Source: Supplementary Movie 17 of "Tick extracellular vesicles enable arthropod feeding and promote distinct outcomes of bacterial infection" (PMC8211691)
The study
The authors purify extracellular vesicles (small membrane-bound particles released by cells) from tick cell lines, salivary glands and saliva, and test what they do in tick feeding and in bacterial infection of mice. They also ask whether infecting tick cells with microbes affects the vesicles these cells release.

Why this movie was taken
It is the uninfected control for a pair; the other movie shows vesicles from the same cell line infected with the intracellular bacterium Ehrlichia chaffeensis. The cells are Amblyomma americanum AAE2, an embryo-derived tick line. Vesicles were collected from vesicle-depleted culture medium by stepwise centrifugation, 0.22 µm filtration and ultracentrifugation, then resuspended in PBS. No cells are in view: this is a single-panel, greyscale nanoparticle tracking recording (NanoSight instrument) of particles in liquid. Bright spots are light scattered by particles; no fluorescent marker is described, and a spot's apparent size is not the particle's true size. The software estimates size from particle motion and also gives concentration. 240 frames; frame interval and scale are not given.

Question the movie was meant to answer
How many particles, and of what sizes, are in the vesicle preparation from uninfected AAE2 cells?

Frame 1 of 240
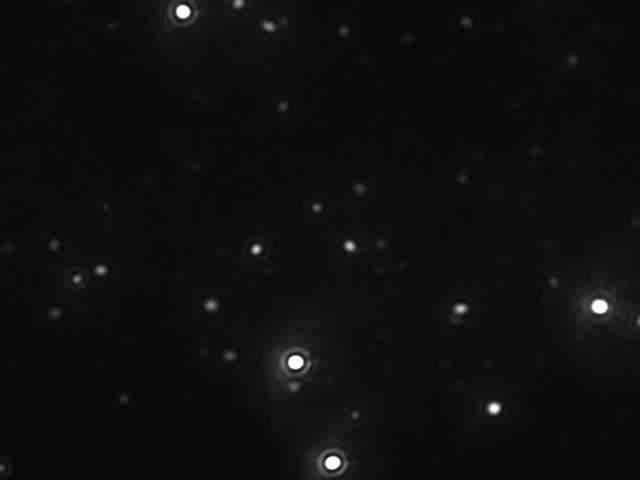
The particles in this liquid are probably mostly extracellular vesicles shed by uninfected AAE2 tick cells. In animal cells generally, such vesicles form in two ways: endosomes fill with small internal vesicles and release them by fusing with the plasma membrane, or the plasma membrane buds outward directly. Each lipid-bilayer sac carries proteins and RNA from its parent cell, and ticks can pass such cargo to the host in saliva. Here the vesicles are cut off from their cells and suspended in PBS, so what should move them is collisions with water molecules, plus any bulk flow. Smaller particles diffuse faster, which lets tracking estimate their size and set the uninfected baseline for comparison with *Ehrlichia*-infected cells.

The preparation starts out dispersed and mixed: a few dozen separate particles are detectable, most of them faint, with some intermediate and four scattering intensely. Scattering rises steeply with size, so this range suggests many small vesicles and a few larger ones, although focal depth and composition also affect brightness. The brightest could be large vesicles or clumps formed after filtration, perhaps during ultracentrifugation; their rings are diffraction, not membranes. Scattering alone cannot separate vesicles from protein aggregates or lipoproteins, and one frame cannot yet show diffusion.

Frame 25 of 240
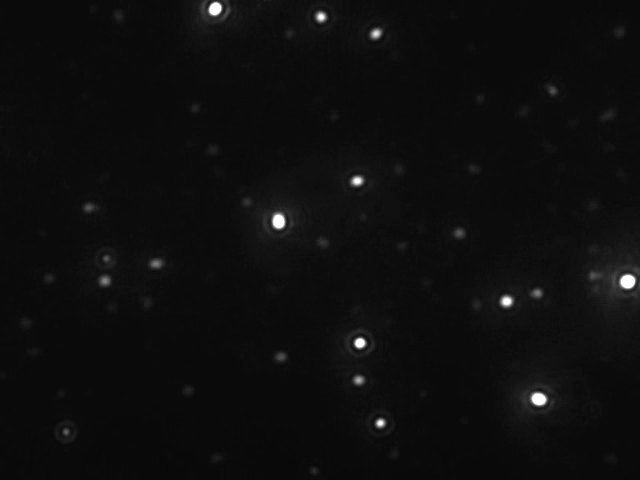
The particles are diffusing individually while the liquid carries them along. Those I can follow mostly drift rightward and toward the top of the field, a shared direction that points to bulk flow rather than propulsion, since vesicles have no motor. On top of this, each takes its own irregular path: one mid-field particle moves almost straight upward while neighbours travel mainly sideways. That disagreement is what uneven water collisions should produce, and it, not the drift, carries the size information. Faint particles shift too unpredictably here to follow reliably.

The particles probably remain separate: the faint companion beside a bright central particle repeatedly changes its spacing, and another close pair ends farther apart, so neither looks bound.

Brightness is a weaker size guide than my first note suggested, because one initially intermediate particle became among the brightest while two of the original four dimmed, probably by moving in depth through the illumination, or by tumbling if irregular. Nothing yet distinguishes vesicles from other particles.

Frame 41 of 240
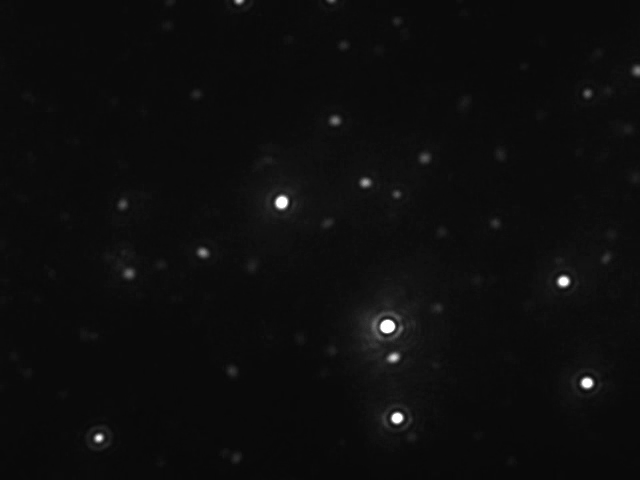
The particles keep diffusing separately as weak flow carries them through the observed volume. The clearest test is an intense right-hand particle with a fainter companion: the companion closes in, is nearly lost beside it at frames 33 to 34, then a faint spot emerges on its other side and ends just above it, much dimmer. If this is the same companion, fusion would have left one object, so the two probably just overlapped in projection, although so faint a particle is hard to follow through its neighbour's glare.

Two particles in the lower central group change scattering strongly. The upper one fades from frame 28 to 36 and recovers within two frames to become one of the field's most intense; the lower one dips and recovers at least three times between frames 30 and 37. Vesicles would hardly swell and shrink reversibly in PBS that fast. Depth movement, uneven illumination or tumbling is likelier, and because the lower one's earlier dips are not shared, no common cause is needed. This strengthens the case against sizing by brightness.

Rightward drift persists while single paths differ: a bright central particle mainly moves upward, while two on the right travel much farther sideways. One bright particle has left and two are leaving at the top edge, so the visible count samples the preparation rather than tracking a fixed set.

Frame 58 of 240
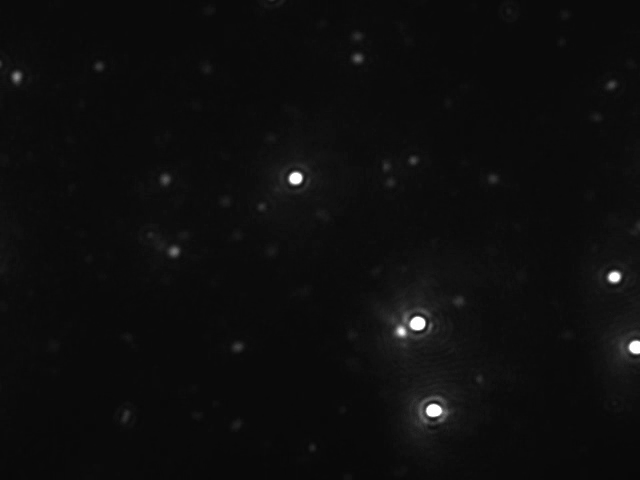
The particles are still diffusing separately while flow exchanges which ones are sampled. All the intense particles I can follow shift rightward and upward, but by unequal amounts: the central one moves mainly upward, while those on the right travel much farther sideways. Brownian motion probably explains much of this scatter, although flow that varies with depth could add to it. One right-hand particle is now leaving the volume as another enters on the left, so concentration has to come from an average over many frames.

My last note was too quick to call both top-edge particles departing: one came back more fully into view at frame 49 before retreating, a reversal that fits diffusion superimposed on drift.

The faint companion approaches its intense neighbour again, passing from below to its lower left. The two remain distinguishable throughout, further evidence against binding or fusion. Brief elongation of the right-hand particles at frames 44 and 49 is probably motion during exposure, not vesicles deforming.

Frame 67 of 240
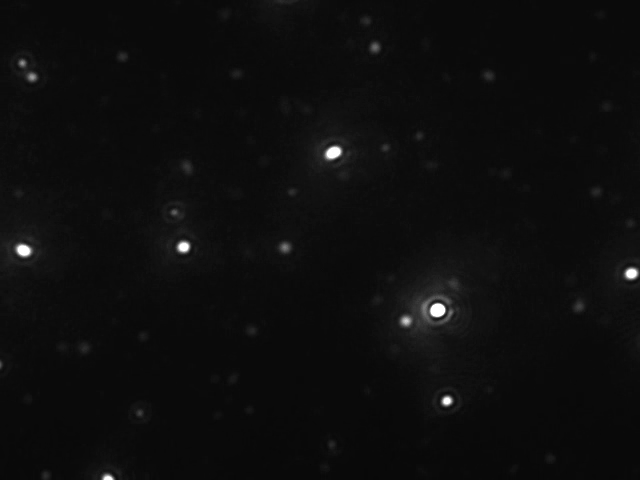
The particles keep diffusing independently on the shared drift, and their scatter now looks more Brownian. The central particle, which earlier moved mainly upward, now travels farthest rightward, about twice as far as the right-hand particle that used to outpace it. That reversal weakens my suggestion of depth-varying flow, unless the particles changed depth.

The lower central particle drops abruptly to a weak scatterer at frame 63, then partly recovers by frame 67 along a continuous path, while its intense neighbour stays bright. No field-wide illumination change can be responsible, so brightness again varies particle by particle. Depth movement, local unevenness of the beam or tumbling of an irregular clump all remain possible; dissolution and regrowth of a vesicle is implausible.

The faint companion nearly doubles its distance from its neighbour, again showing no lasting binding. One right-edge particle leaves while bright ones enter at the left and bottom edges, so the sampled set keeps turning over.

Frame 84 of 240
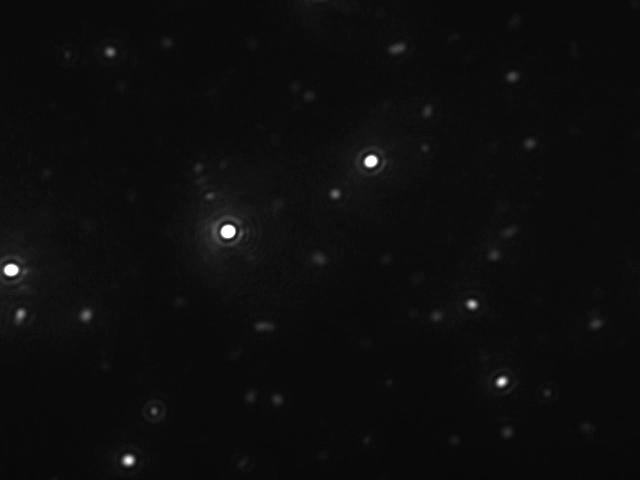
The particles still wander independently through weak flow, and one now ends against it: the intense particle at the left edge drifts leftward and downward, while about nine in ten of those that can be followed throughout go rightward. The upper central particle moves right but slightly down. Across all of them the mean motion remains rightward and upward, at close to the rate of earlier intervals, so the flow itself has not changed. These exceptions are what Brownian steps around a steady drift would produce, and a local eddy is not needed.

The upper-left pair more than doubles its separation, so those two particles were not stuck together.

Scattering changes independently too. By frame 70, one left-central particle dims while its right-hand neighbour brightens; the neighbour peaks near frame 73 and fades, while the first becomes one of the field's most intense. The formerly brightest particle fades steadily. Such opposing changes argue against uniform lamp fluctuation or vesicle growth, and probably reflect particles moving in depth. Motion, not brightness, remains the better guide to size.

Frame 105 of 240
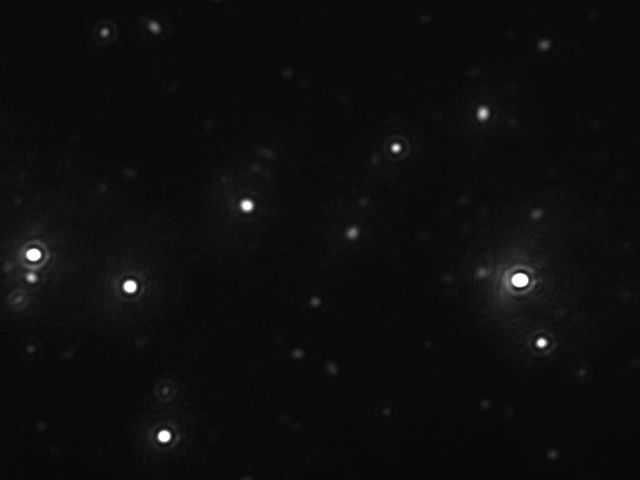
The liquid again carries the particles rightward and upward, and Brownian motion scatters them around that drift; nearly all the intense particles I can follow rise. The left-edge particle dips until frame 88, then climbs and turns back rightward. An upper-right particle advances, steps back near frame 101 and advances again. Such brief, unsynchronised reversals are what diffusion around a steady flow produces, rather than a lasting local eddy.

Around the left-edge particle, a weaker neighbour halves its distance and another appears between them by frame 95. The original two remain distinct at frame 105, so nearness alone gives no evidence of vesicle fusion or aggregation. The intense particle's elongation at frames 98 to 101 is probably motion blur or overlap.

Two modest scatterers, one on the right and one on the left, become intense while both earlier central leaders dim. Vesicles would hardly grow this way in PBS; the particles are probably changing depth, so a single-frame census would misjudge both number and size.

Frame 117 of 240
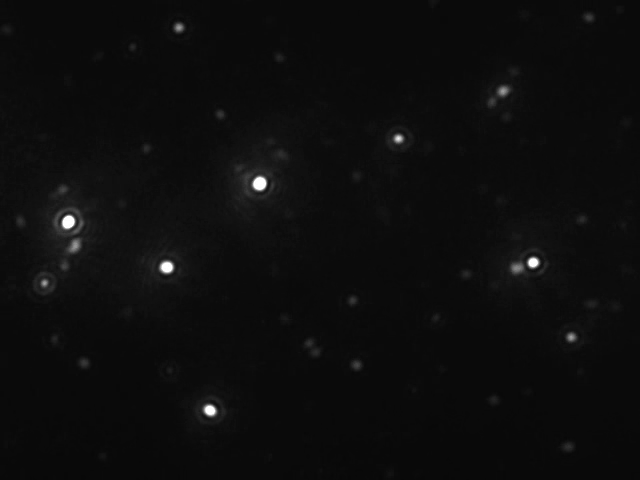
The particles keep diffusing in a rightward and upward drift. Six intense or moderate particles on the left side all advance rightward, while the central and upper-central ones mostly rise or barely shift, which could suggest uneven flow. Including the fainter particles, however, the left and right thirds of the field move rightward equally fast and the middle only slightly slower, so the contrast among these few probably comes mainly from Brownian steps. Any real unevenness is small, and the shared drift still has to be removed before sizing.

The weaker neighbour below the left-edge particle looks single at frame 109, elongated at 111 and double by 113. This is probably two overlapping particles separating rather than a vesicle dividing, which purified vesicles would hardly do in PBS.

The intense right-hand particle loses much of its scatter after frame 111 as a fainter one closes in, yet the two remain distinguishable at frame 117. A faint lower-central pair stays close from frame 107, but its spacing varies nearly twofold, so a loose association remains possible and rigid attachment is unlikely.

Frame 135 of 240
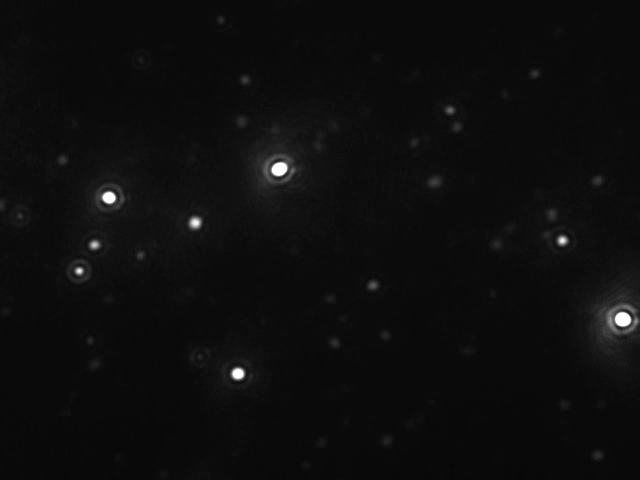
Bulk flow still carries the particles rightward and upward, with diffusion scattering them around it. Left, central and right-hand particles now advance at similar rates, and an upper-right one outpaces most of the left group, so individual leads pass from one place to another as Brownian motion would make them.

Beside the intense left-edge particle, the weaker neighbour drifts off rightward and fades, while another rises from below to take up a similar position. Proximity here is a passing encounter. The right-hand companion swings from lower left to upper left of its neighbour and overlaps it near frame 129. By frame 135 one clear scatterer remains beside faint ones; vesicle fusion need not be involved, since the pair dimmed and the companion may simply have lost focus.

The lower-right particle brightens at frame 118, fades until about 130, then becomes one of the field's strongest scatterers by 135, along a continuous path. Such reversals probably reflect movement in depth, not vesicle growth. The faint lower-central pair stays close through frame 132, then probably separates, weakening my suggestion of loose association.

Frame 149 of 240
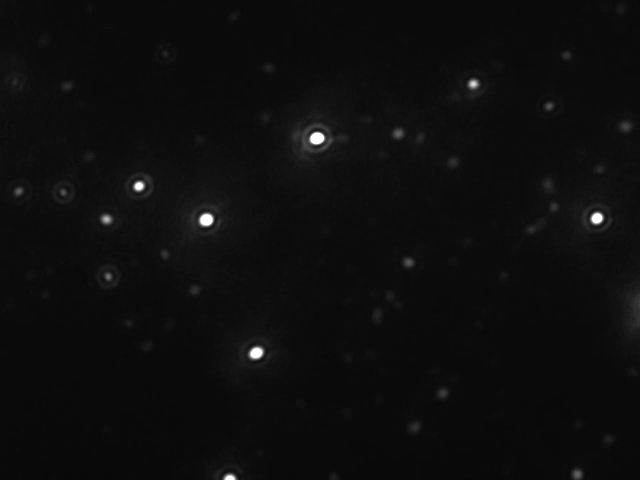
The liquid still carries the particles rightward and upward, but diffusion gives each a different route. The left-hand intense particle sinks until about frame 140, then climbs above its starting height, while the one to its right barely advances. A weaker particle closes to about 60% of its original distance from the left-hand one by frames 138 to 140, then draws away, so again they did not bind. The intense particle looks two-lobed at frame 142 but single just before and after, probably a jump during the exposure rather than a vesicle dividing.

The upper-right pair is less settled: its spacing shrinks through frame 144, then only one particle is resolved, brighter by frame 149. Overlap or loss of the companion from focus is likeliest, but attachment remains possible.

The upper central particle fades and recovers while the mid-left one brightens, so depth movement still seems probable. The right-edge scatterer leaves as another enters at the bottom, renewing the sample.

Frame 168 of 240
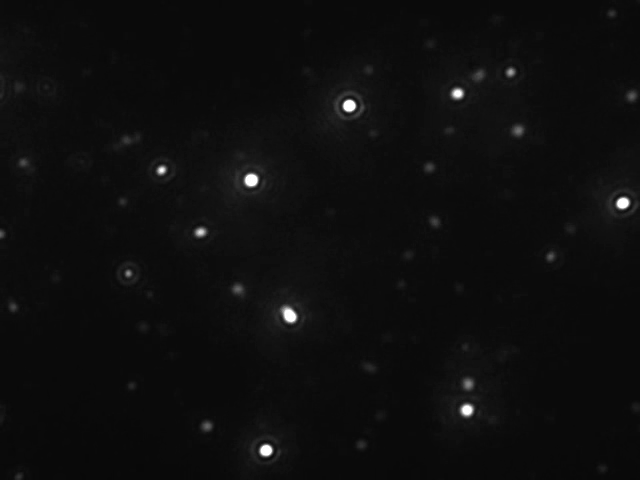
Over this interval flow outweighs diffusion: six intense particles, from the left edge to the right, all move rightward and upward by broadly similar amounts. Drift adds up steadily while Brownian displacement grows only with the square root of time, so the shared motion must be removed before sizing. What remains is still irregular: the left particle covers about half the distance of its neighbour to the right.

Scattering passes between particles again. The upper-right leader weakens by frame 162 while a separate particle to its left brightens by 168. On the left, an intense particle fades by 159, and a faint one below it strengthens by 165. Depth movement explains these opposite changes better than vesicle growth.

The lower-right pair closes to little more than half its spacing, and the lower member brightens markedly after 159, yet both stay distinct. The earlier upper-right pair shows no clear re-separation, so attachment there remains unresolved. The lower central particle's elongation at 168 is probably motion blur.

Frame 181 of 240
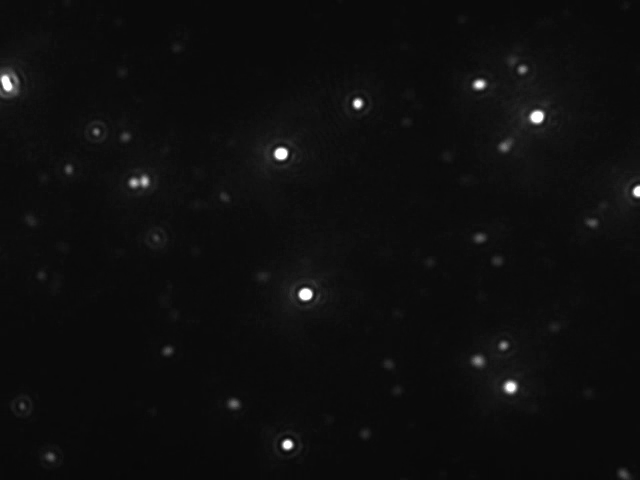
The same rightward and upward drift carries most particles, but over this shorter interval it has had less time to outrun diffusion, so the scatter shows more. The lower-right intense particle advances about five times as far as the upper central one, and a left-hand particle ends farther left than it began, against the flow. Since no vesicle can swim, uneven water collisions probably explain this, perhaps with some local variation in flow.

Close encounters remain mostly transient. The lower-right pair closes to about 60% of its spacing by frame 172, then separates to well beyond its starting distance, so those two never bound. On the left, a faint particle approaches and brightens beside the backward-moving one; by frame 181 they sit side by side, still two, too briefly to judge attachment.

The right-edge scatterer dims at frames 175 to 177 and recovers, while the upper central one fades and an upper-right one brightens, again fitting depth movement. The lower central particle's elongation changes orientation by frame 172 and then disappears, supporting motion blur.

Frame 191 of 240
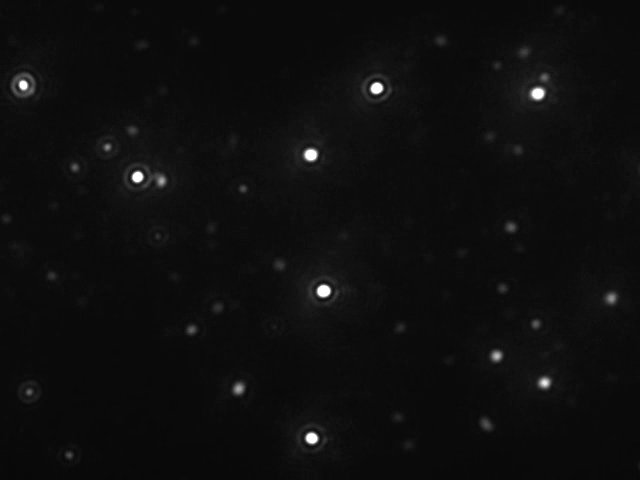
The particles still ride a mainly rightward flow, but diffusion spreads their routes widely: the lower-right intense particle advances about as far as any traceable one, while the upper-right one rises almost straight up. The left-edge particle stalls until about frame 186 and only then moves inward. Such uneven progress fits random water collisions, although locally variable flow could add to it.

The side-by-side left pair, which I could not judge last time, converges into one spot by frames 184 to 186, then separates to more than twice its starting spacing. The particles probably overlapped in projection; fusion would hardly reverse, although I cannot tell which partner ended on which side. A fainter right-hand pair also closes and looks single at frame 188. By frame 191 a much weaker neighbour lies nearby, so separation is likely but not certain.

The upper central particle fades at frame 186 and recovers, again fitting depth movement. Sampling keeps turning over as the right-edge scatterer leaves and another brightens below its exit.

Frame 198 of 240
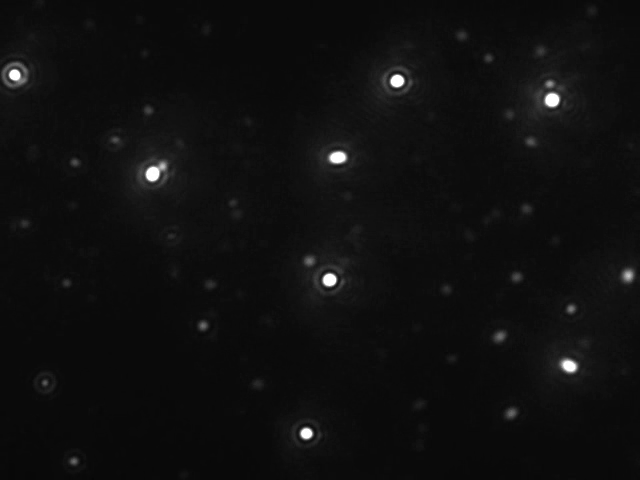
The particles keep diffusing around a weak rightward drift, and two intense ones now end up against it. The left-edge particle moves back outward and up and the bottom central one slips slightly left, while the upper central, mid-central and lower-right ones advance strongly. Independent water collisions probably explain this divergence, although locally uneven flow could add to it.

The left pair meets again: the companion swings from the right of its intense neighbour to its upper right, nearly overlaps it at frame 195, then stays close at similar spacing and orientation through 198. Attachment is possible, but a few frames cannot distinguish it from a passing encounter. At the upper right, a companion's spacing widens by about half at frame 195 and closes again, which argues against rigid attachment.

A lower-left-central particle dims steadily from frame 192 while the lower-right one stays intense, again fitting movement in depth. Elongation of two particles at frame 198 is probably motion during exposure.

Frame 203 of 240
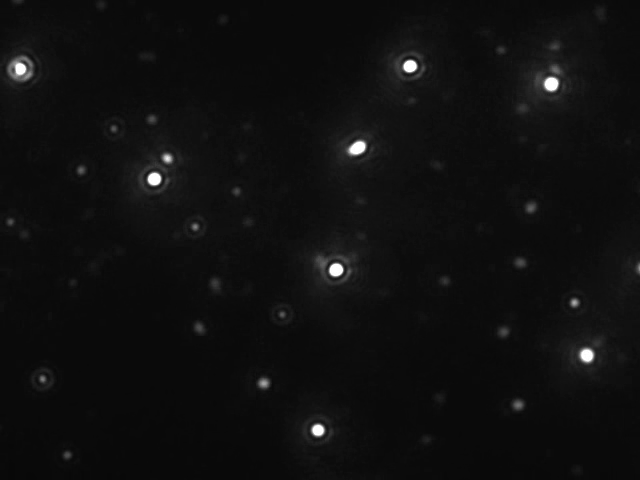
The left pair is at least not rigidly attached. The companion passes above its intense neighbour, the two nearly merge at frame 200, and by frame 203 it stands clear at almost twice its starting distance. It has not wandered far from its neighbour, though, so neither loose association nor a slow chance encounter is excluded. The upper-right pair is equally hard to call: the spacing stays roughly constant as both particles rise, but the companion swings from side to side and fades.

Flow again carries most intense particles rightward and upward, including the left-edge and bottom ones that had just gone against it, so those reversals look like Brownian excursions rather than lasting counter-flow. Diffusion still spreads the paths: the mid-central and lower-right particles advance most, the upper-right one only rises, and the intense left one sinks.

Below centre, a very faint ringed particle strengthens from frame 201, probably by drifting into better focus or light, while the right-edge scatterer leaves, so the sample keeps turning over.

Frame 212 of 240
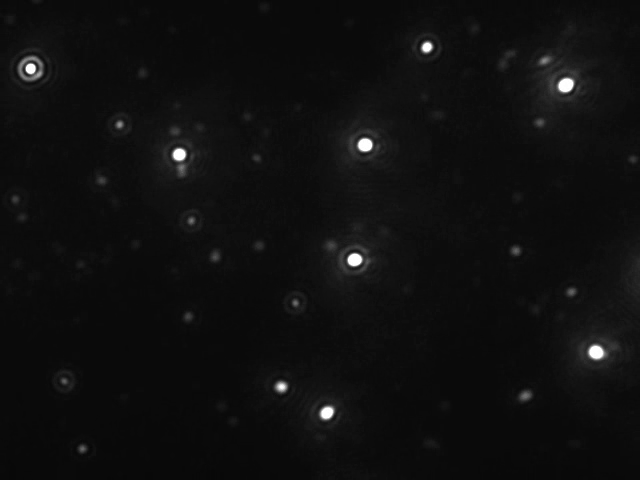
Flow still carries every intense particle rightward, but diffusion reshuffles them. The left intense particle, which had just been sinking, now climbs and travels farthest, while the mid-central and lower-right ones advance much less. Reversals like this are what random water collisions produce. They are poor evidence for a fixed flow pattern.

The left pair crosses again. The gap narrows as the intense particle rises toward its companion, the two overlap near frames 207 to 209, and a fainter particle then emerges below. It is probably the same companion, so projection explains this better than fusion or division, though a swap during overlap is possible. At the upper right, the nearby companion ends at about twice its starting spacing, with identity uncertain because two faint particles began close together. That weakens my loose-association suggestion.

A faint particle right of centre vanishes by frame 209, probably by leaving the focal depth, and the right-edge scatterer exits. Sampling continues to turn over.

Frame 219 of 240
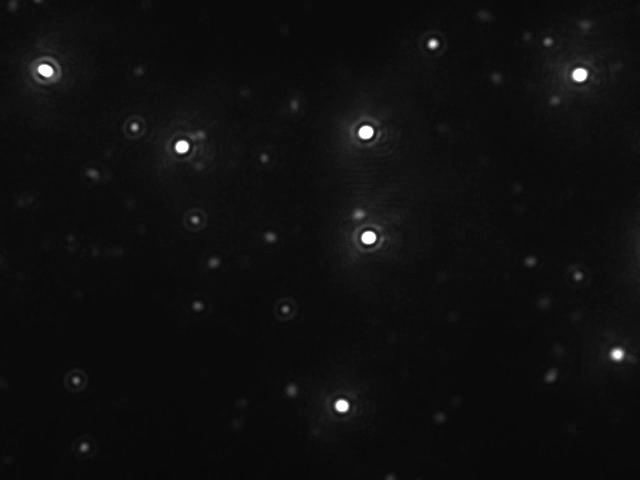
The particles keep their weak rightward flow, with diffusion giving each its own path. Most intense ones advance, and the lower-right one goes farthest, yet the upper central one rises almost straight up. A faint ringed particle left of centre even slips backward and down. The left intense particle sinks until about frame 215, then climbs, another reversal that steady flow alone would not produce.

The mid-central particle rises toward a fainter companion: their gap shrinks to under half by frame 217, while the companion swings from upper left to nearly above, then reopens to about its starting distance. Rigid attachment is unlikely. The left companion disappears near its intense neighbour by frame 214, and two faint particles flank that neighbour's right side by 219; I cannot tell whether either is the same one, so this encounter says little about binding.

A lower-central particle fades steadily while its bright neighbour does not, and the lower-right one weakens from frame 217. Movement out of the best-lit or focal depth probably explains both better than vesicle shrinkage.

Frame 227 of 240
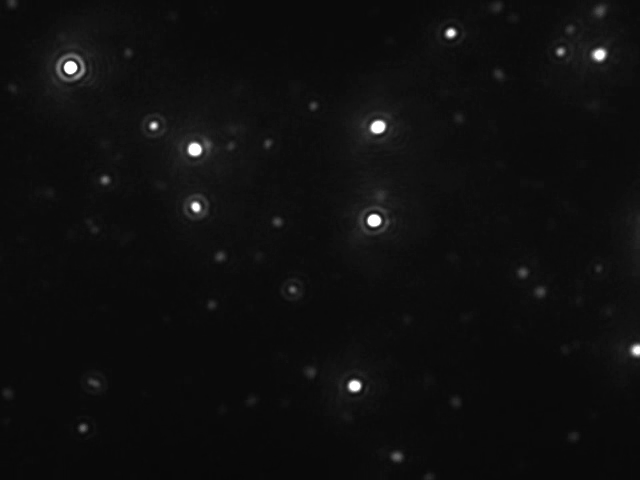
The particles still ride a rightward, mostly upward flow, with diffusion making their progress unequal. All eight intense ones move rightward: the left-edge particle goes farthest inward, the upper-right one climbs steeply as it advances, and the mid-central one mainly rises. Among the ringed particles, one below the left intense scatterer and one near the lower left rise almost straight up while others travel rightward.

The mid-central companion swings from upper left to upper right while its gap widens by about a third, then returns to the starting value. It also fades sharply, so rigid attachment remains unlikely, although loose association is not excluded. The upper-right companion's gap shrinks by over a third by frame 223, then partly reopens, again without merging.

The ringed particle below the left intense one brightens after frame 224 as the upper-right leader dims and a lower-left one fades. Such opposite changes again fit movement in depth better than vesicle growth or shrinkage. The lower-right scatterer has reached the edge of the observed area.

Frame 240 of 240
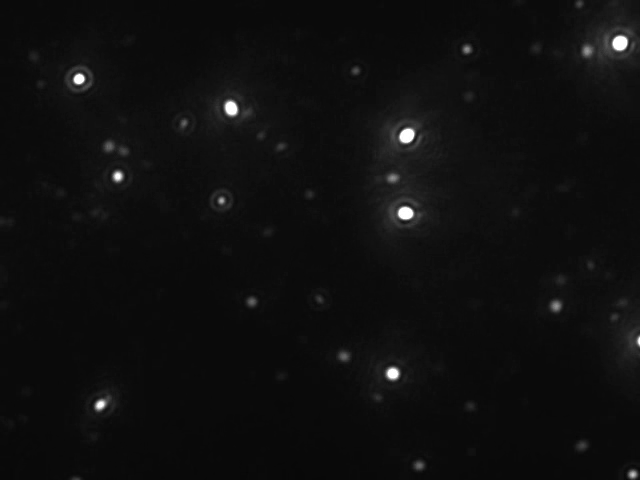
The particles end the recording still diffusing on a rightward flow. The left intense particle climbs steeply and the bottom central one travels farthest sideways, while the left-edge and upper central particles advance but sink, as independent water collisions would produce. The lower-right scatterer nearly exits at frame 229 but then returns and hovers at the edge, against the drift.

At the lower left, two particles close to about half their spacing by frame 236. The upper fades, the lower becomes intense, and a two-lobed spot remains at frame 240. Overlap or motion blur is likely, but attachment stays untested. The mid-central companion crosses to the upper left and its gap widens by nearly half, which further weakens loose association.

Across the movie, the preparation looks mostly dispersed, with no confirmed fusion or lasting aggregation. The uninfected baseline must come from drift-corrected tracks and counts over many frames; these images do not establish actual sizes or concentration, or prove that the particles are vesicles.

